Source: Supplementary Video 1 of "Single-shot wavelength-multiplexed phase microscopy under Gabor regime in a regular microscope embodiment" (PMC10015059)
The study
The authors add three-colour laser light (450/532/635 nm) and a colour camera to an upright microscope (20×, 0.46 NA), record defocused holograms in one exposure, and compute label-free phase images.

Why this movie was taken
To try the method on a moving biological sample. Live human sperm swim freely in a 20 µm deep chamber; the semen is unprepared, so other seminal particles are present. A sperm is about 45 µm long, with a head of 4–5 µm and a tail under 1 µm wide. Three panels show one recording: left, blue light only, simple back-propagation (AS; B); middle, iterative three-colour reconstruction (G-S; RGB); right, the same plus complex field filtration (G-S + CFF; RGB). Grey is phase, 0 (white) to -2.5 rad (black). Recorded at 90 fps for 4 s; printed clock 0.01 to 3.96 s. Scale bar 50 µm.

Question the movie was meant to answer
How do the cells, other particles and background look over time in each reconstruction?

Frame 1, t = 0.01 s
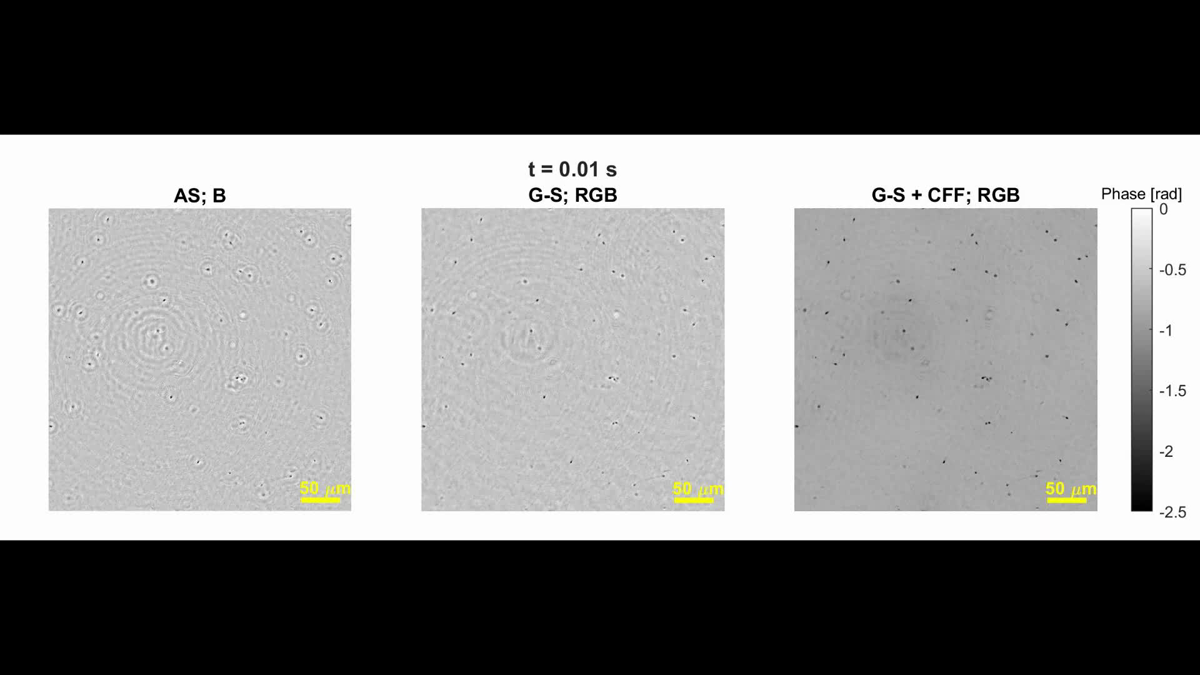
Human sperm are suspended in unprepared semen within a chamber 20 µm deep, less than half a sperm's length, so they swim mostly in a thin layer but can still change depth and roll. Each cell carries tightly packed, protamine-bound DNA in a small head, driven by a flagellum. From other work, dynein motors slide the axoneme's microtubules using ATP from midpiece mitochondria and from glycolysis along the tail, bending it roughly 10–20 times per second. Viscosity dominates at this scale, so a cell advances only while its tail beats.

The recording asks whether these fast cells can be followed without labels, and told apart from other seminal particles, over 4 s.

At the start, a few dozen compact dark bodies lie sparsely scattered with no shared orientation. Many are probably sperm heads, whose dense contents strongly delay light; several look oval, as a flattened head would, and a few carry a short stub that is probably the thick start of the tail. Most tails are too thin to see, but near the scale bar one head trails a faint curved line about 35 µm long, probably a nearly complete flagellum. Fainter spots and pale round bodies may be debris, other particles or cells at another depth, and one tight group could be clumped cells or debris. The broad concentric rings are diffraction, not cell structure. One instant cannot separate swimmers from immotile cells; displacement will.

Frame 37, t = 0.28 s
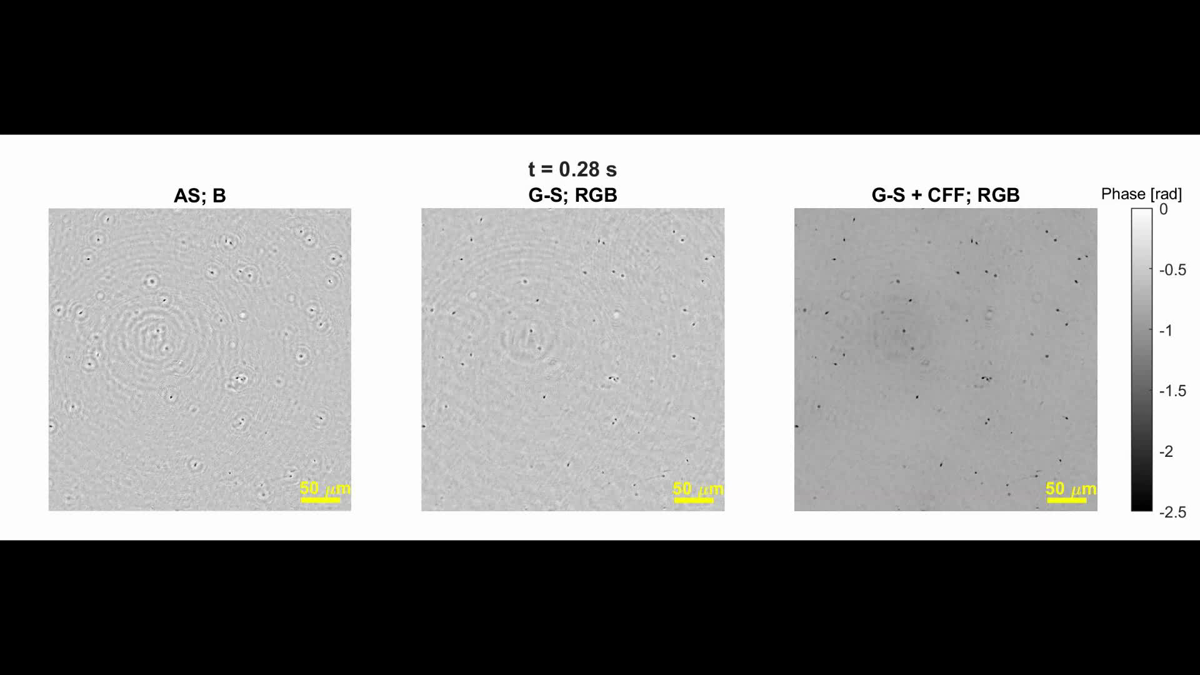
Several sperm are already swimming. In the upper part of the field, one head glides about 6 µm toward a neighbouring pair of dark bodies in 0.27 s (roughly 23 µm/s). Near it, a second head moves about 8 µm, coming from above a stationary partner to lie almost beside it. A third, toward the upper left, covers about 8 µm, and a fourth, low in the field, about 5 µm. Each distance is at least a head's length, far beyond Brownian drift for bodies this size, and the headings differ while neighbours stay put, so bulk flow is not carrying the cells. At the beat rates known from other work, this would take about three to five tail strokes, so each probably gains only 1–3 µm.

Below the tight group, one of two touching bodies swings about 4 µm around its fixed neighbour. It could be a slow swimmer or a cell held by its tail.

Most other dark bodies, the tight group and the pale round body keep their positions. They may be immotile or dead sperm, cells stuck to the glass, or other seminal particles. A cell beating in place could look the same with its tail unseen, and 0.27 s is too short to exclude slow swimmers.

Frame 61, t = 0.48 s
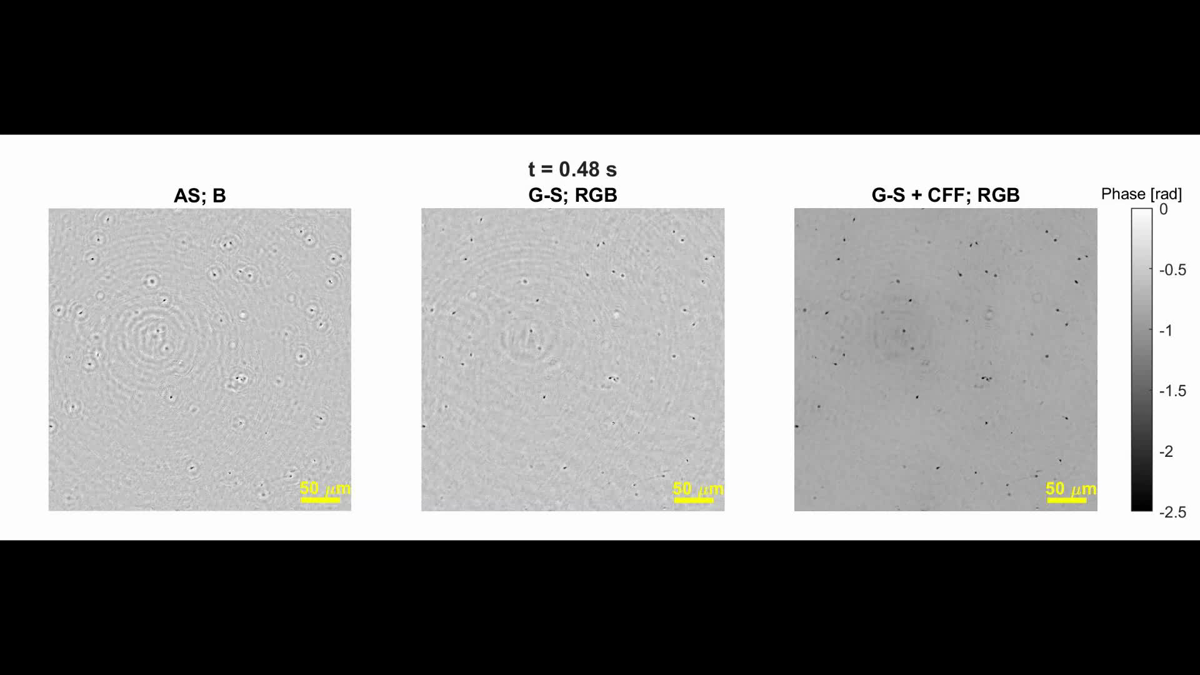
Several sperm keep propelling themselves independently. The upper swimmer keeps its heading and covers another 4 µm in 0.2 s, again about 20 µm/s, so its flagellum is probably beating steadily. Higher up, the cell beside its stationary partner slides past it, from slightly above to slightly below, by about 5–6 µm, roughly a head's length, while the partner barely moves. It continues the line it was already following, which suggests a swimmer brushing past rather than a cell held by its tail, whose head would swing along an arc. The low head advances about 6 µm and the upper-left head about 5 µm, so both are sustained swimmers.

Below the clump, the restless body swings back over its neighbour until the two images merge. Unlike the four swimmers, it has gained almost no ground.

These cells move in different directions among stationary neighbours, as self-propulsion predicts and shared flow does not. The clump, the pale round body and most other dark bodies still hold their places, so visible swimmers remain a minority.

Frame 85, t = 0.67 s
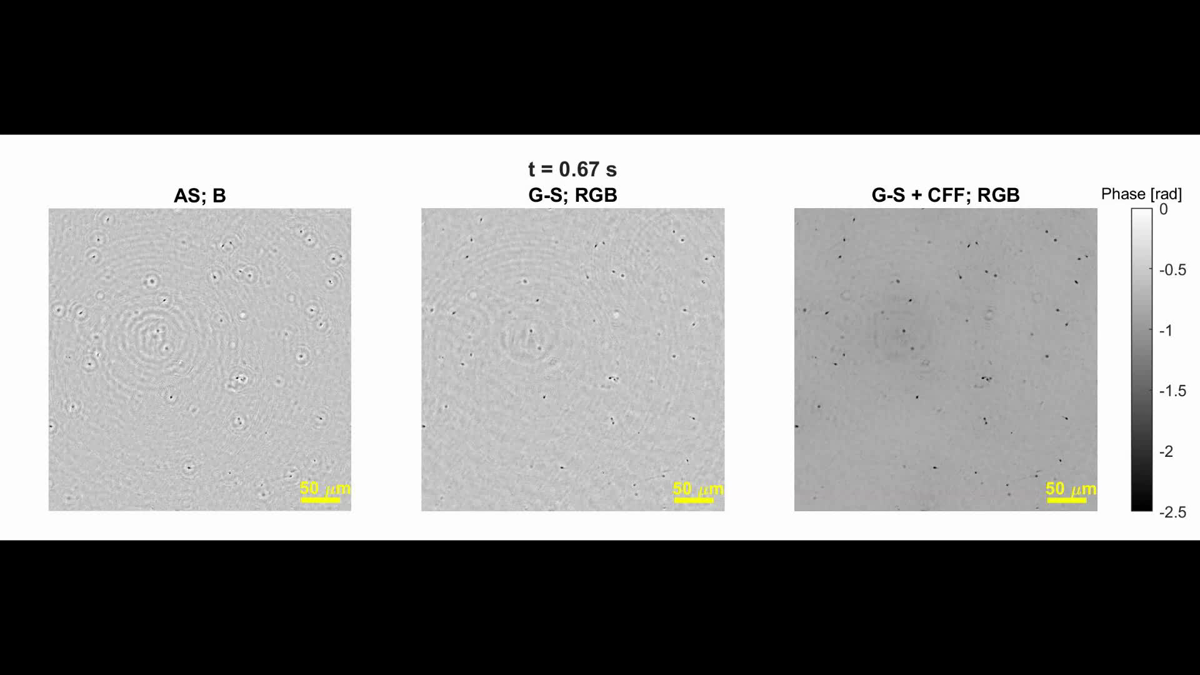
The same sperm keep swimming, each on its own course, so their motility is sustained rather than a brief twitch. The low and upper-left heads each move about 4 µm in 0.19 s, and the upper swimmer about 3 µm, or 15–20 µm/s. The cell that slid past its partner shifts about 3 µm away from it, widening the gap from 8 to 11 µm while the partner holds still. This favours a free swimmer brushing past.

Averaged since the start, the four travel at about 20–25 µm/s. By the WHO convention, 5–25 µm/s is slow progressive motility, so they sit near the boundary with rapid swimming and cannot be classed firmly from so short a stretch. Unwashed, viscous seminal plasma or a cool stage could hold speed down; the movie tests neither.

Below the clump, the restless body emerges on the far side of its neighbour, about 6 µm from it, still without steady progress.

The clump, the pale round body and most other dark bodies remain fixed. After two-thirds of a second, immotility or adhesion becomes likelier for the sperm among them, but very slow cells and unseen beating in place remain possible.

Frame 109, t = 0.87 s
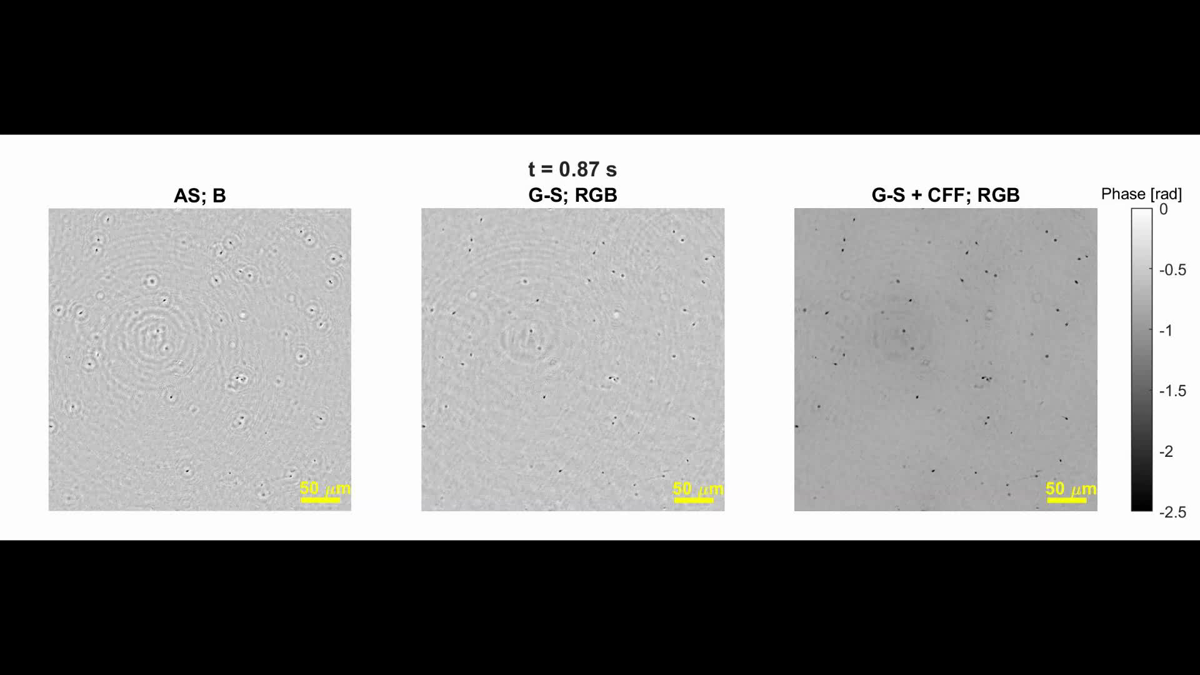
The sperm that slid past its partner is now clearly swimming free. Its head moves away along the same line by roughly 8–9 µm in 0.2 s, opening the gap from about 11 to 17 µm while the partner stays put. A head swinging on a tethered tail would be expected to curve back, so a tether now looks unlikely. Its oval head lies roughly along its path, as expected of a cell pushed from behind by its tail.

This step is about 40 µm/s, faster than before, but more than half of it comes as one jump near 0.70 s. The upper swimmer, the low swimmer and the restless body below the clump jump in that same frame. Separate flagella far apart should not do this, so uneven frame timing, not a burst of thrust, probably produced much of the apparent acceleration.

The upper-left swimmer covers about 9 µm, bending toward a stationary body now about 13 µm away. The upper swimmer advances 4–5 µm, and its path now runs alongside the neighbouring pair rather than into it. The low head gains about 4 µm. The clump, the pale round body and most other bodies remain still.

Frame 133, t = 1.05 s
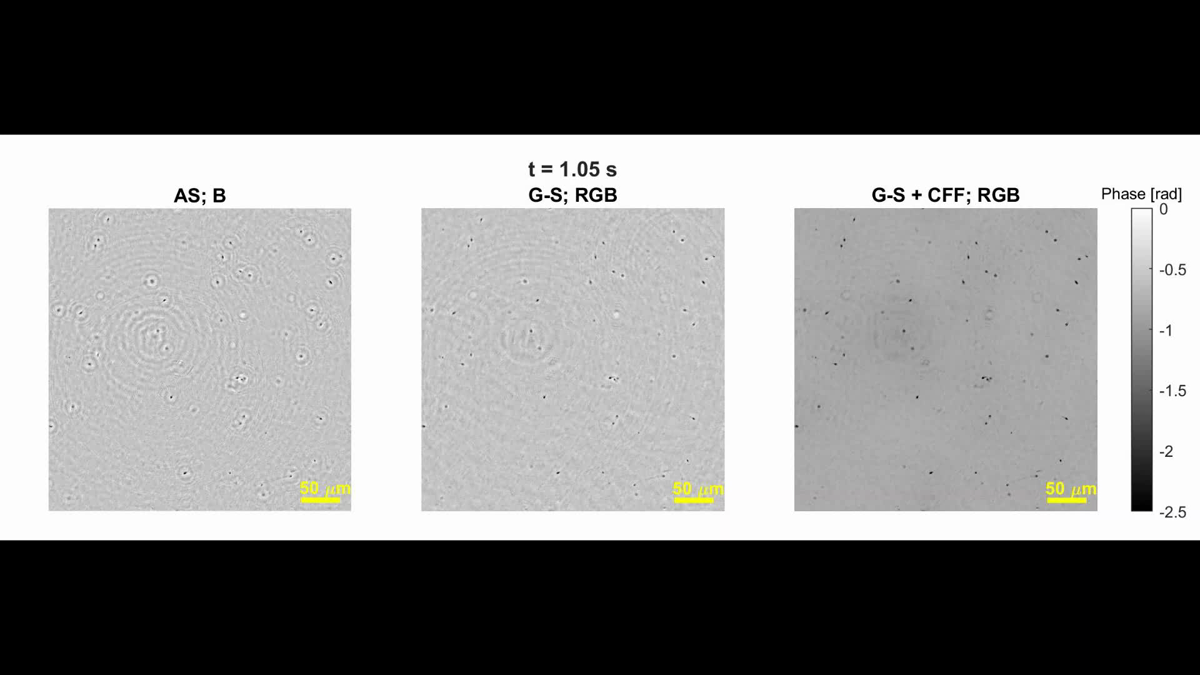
The same sperm keep swimming, so their tails are evidently still delivering thrust a second into the recording. The cell that brushed past its partner adds about 6 µm in 0.18 s, widening that gap from about 17 to 21 µm, at 30–35 µm/s. The upper swimmer gains only 2–3 µm beside its pair of neighbours, and the low head continues sideways by 3–4 µm.

The upper-left swimmer is closing on the stationary body in its path. Its head covers another 5–6 µm (about 30 µm/s) and narrows the gap from about 13 to 8–9 µm. Since the start it has come roughly 25–30 µm along a curving course from below, so it is an established swimmer rather than a tethered head rocking beside a companion.

Below the clump, the restless body has edged to about 10 µm from its fixed neighbour. Its wandering steps gain little ground for their length, unlike the progressive swimmers.

The clump and most other bodies remain fixed, which strengthens the case for immotility or adhesion among the sperm there.

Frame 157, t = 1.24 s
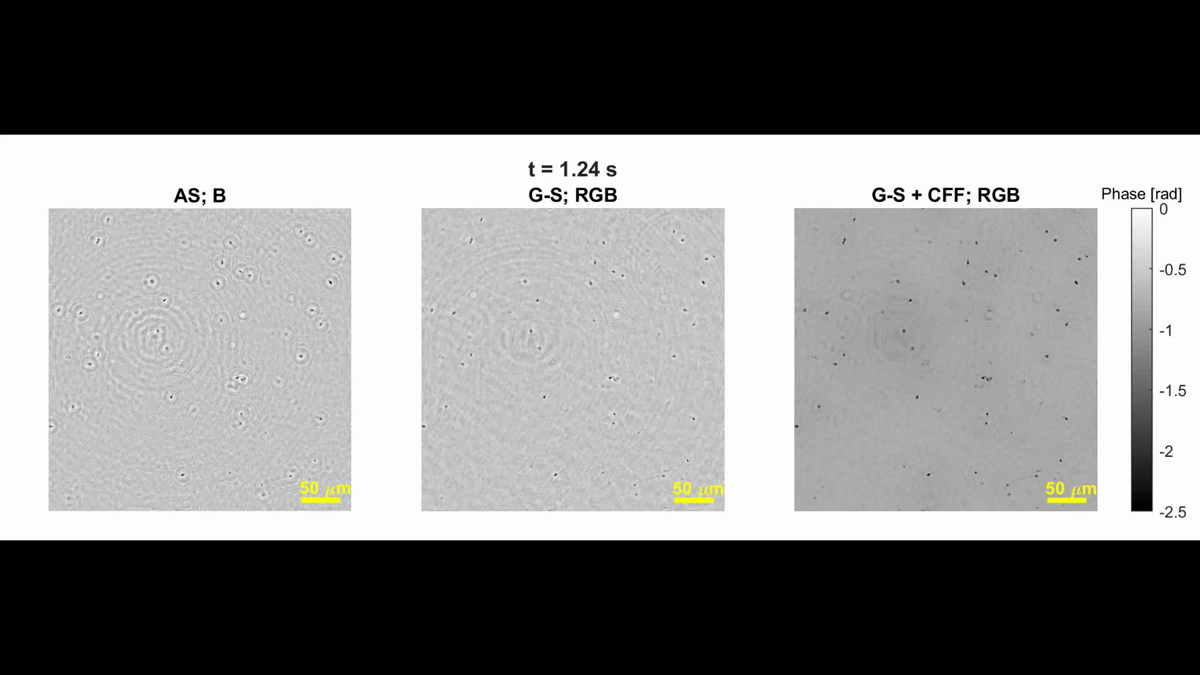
The swimmer at the upper left reaches the stationary body in its path: its head advances 5–6 µm, closing the gap from about 8–9 to 3 µm, roughly 30 µm/s. The two images now nearly merge. Because the phase image projects the 20 µm depth, the cell may be touching the body or passing above or below it; whether it stops or emerges beyond will help tell.

The sperm that brushed past its partner earlier continues on nearly the same heading, widening that gap from about 21 to 27 µm. This is again about 35 µm/s, so its tail is evidently still delivering thrust. The upper swimmer, by contrast, gains only 1–2 µm, less than half a head's length, so its strokes bring little net progress here.

The low swimmer adds about 4 µm. The partner, the tight clump and the pale round body stay fixed, so bulk flow still cannot explain these movements.

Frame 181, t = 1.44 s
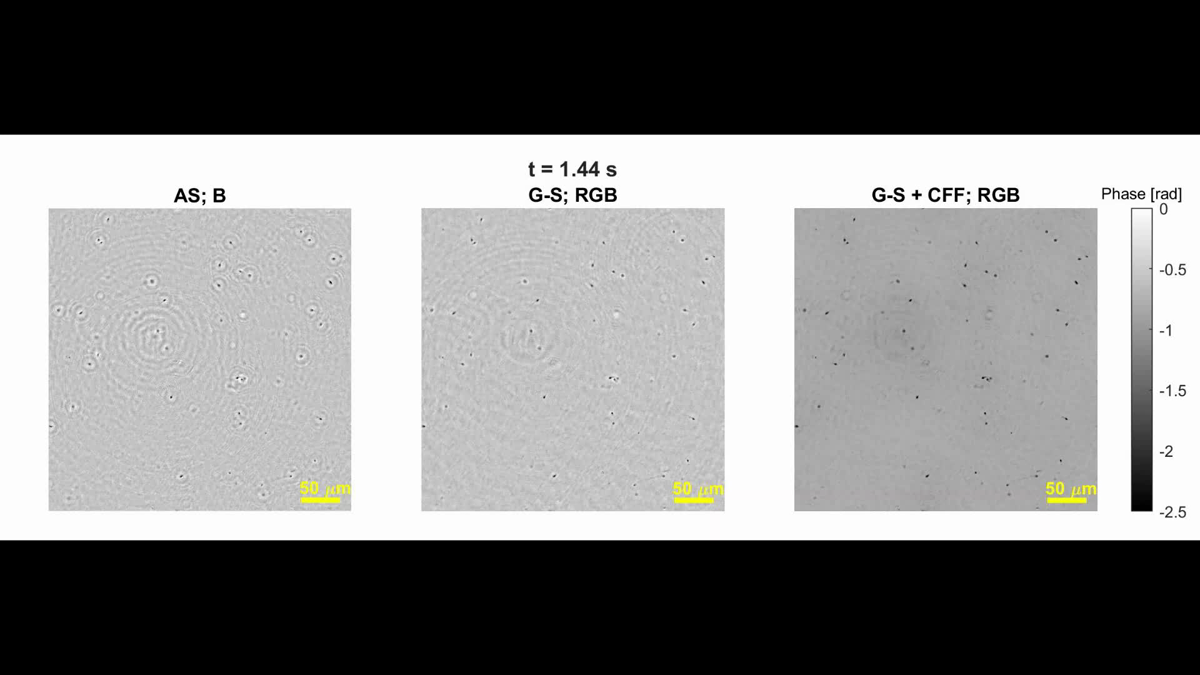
The sperm at the upper left did not stop at the body in its path. The two images merged into one around 1.33–1.41 s, then separated, and by 1.44 s two bodies are distinct again, about 5 µm apart. Two solid heads 4–5 µm long cannot share the same space, so one probably passed above or below the other; a 20 µm chamber leaves room for that. One body still occupies the original fixed position, so the displaced one is most likely the swimmer.

It emerges to the lower right of the other, not straight ahead on the approach, so it may have turned or been deflected, or its head may have swung sideways with a stroke.

Beside the stationary pair, the sperm that brushed past its partner advances another 4–5 µm (about 23 µm/s), now about 31 µm from that partner. The upper swimmer ahead of it shifts about 3 µm, and both have begun to bend their paths to the same side. The pair and clump hold still, so these two are swimming rather than drifting with flow.

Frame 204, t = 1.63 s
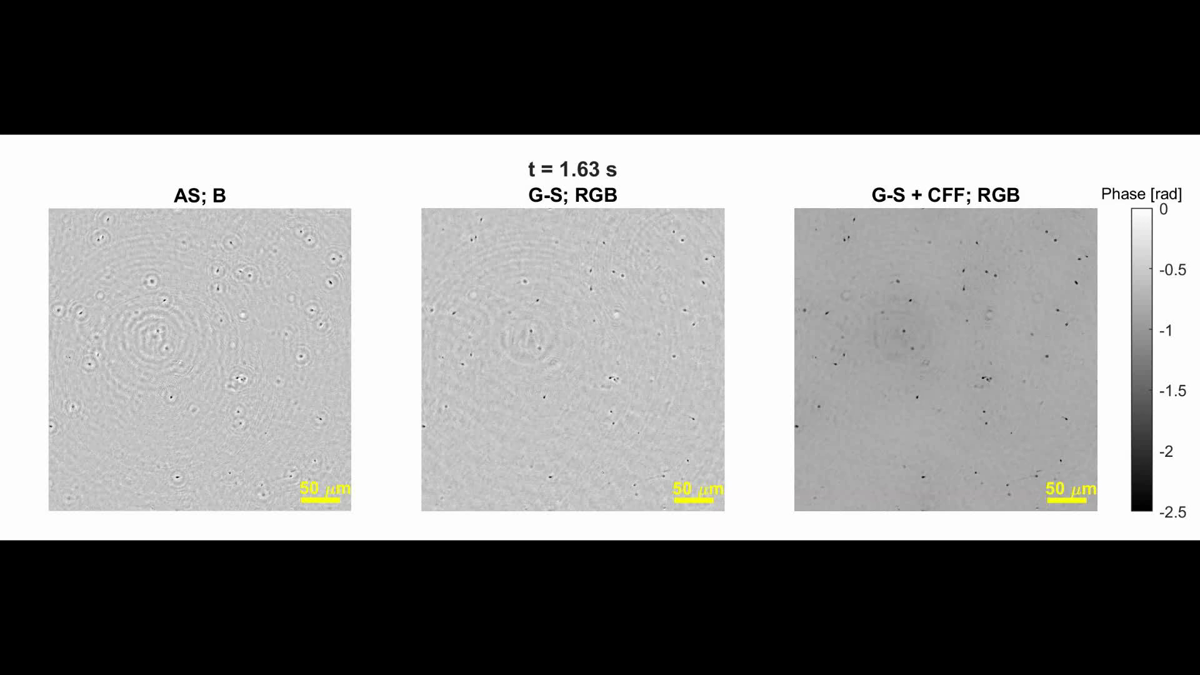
Two sperm are now swimming in file past the stationary pair, and the rear one is catching up. The follower, which brushed past its partner and is now about 38 µm beyond it, advances about 7 µm in 0.19 s (roughly 37 µm/s). The leader, the upper swimmer, gains about 4–5 µm, and their spacing narrows from about 25 to 23 µm. A sperm is about 45 µm long, so the follower's head probably lies alongside the leader's unseen tail. Flow around beating tails can couple neighbouring sperm in other work, but this movie does not show coupling. Both paths bend to the same side; the leader's has been curving since the start, so its turn is not a reaction to the follower's arrival.

The low swimmer continues sideways by about 5 µm. At the upper left, the swimmer covers about 7 µm and now lies to the upper right of the body it crossed, heading away; after its long approach and exit it is swimming past, not swinging.

The clump and most others remain fixed.

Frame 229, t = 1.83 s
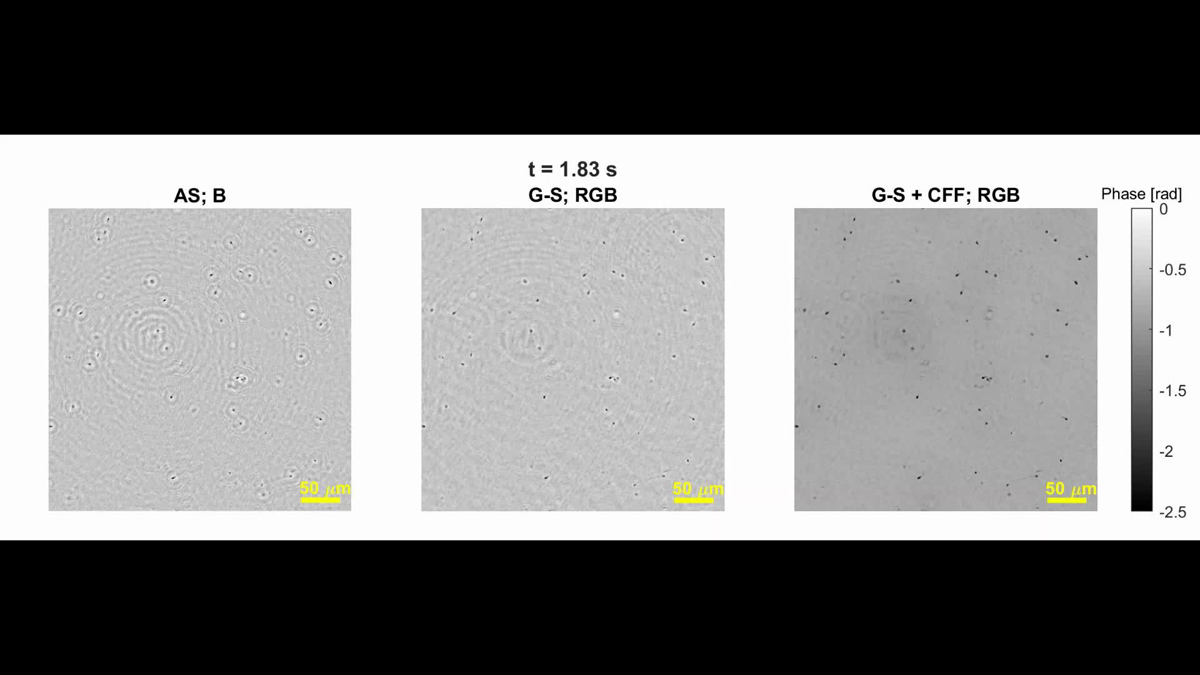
The two sperm that were swimming in file are now curving to the same side, away from the stationary pair. The follower's head covers roughly 10 µm in 0.2 s, about 50 µm/s, and its oval outline tilts along the new path; the leader gains 5–6 µm. Their spacing stays near 23 µm because much of the follower's movement is now sideways. The turn is not abrupt: both headings have been rotating the same way since about 1.3 s. From other work, an asymmetric, nearly planar tail beat carries a sperm along a circular path (PMC8249298), so each cell could be turning by its own beat. Fluid coupling could also contribute, but the tails remain unseen.

Part of the follower's fast step is a jump at 1.81 s that other swimmers share, so uneven frame timing inflates its apparent speed.

At the upper left, the swimmer pulls away from the body it crossed, widening the gap from about 6 to 12 µm. The low swimmer continues sideways by about 5 µm, while the pair and clump hold still.

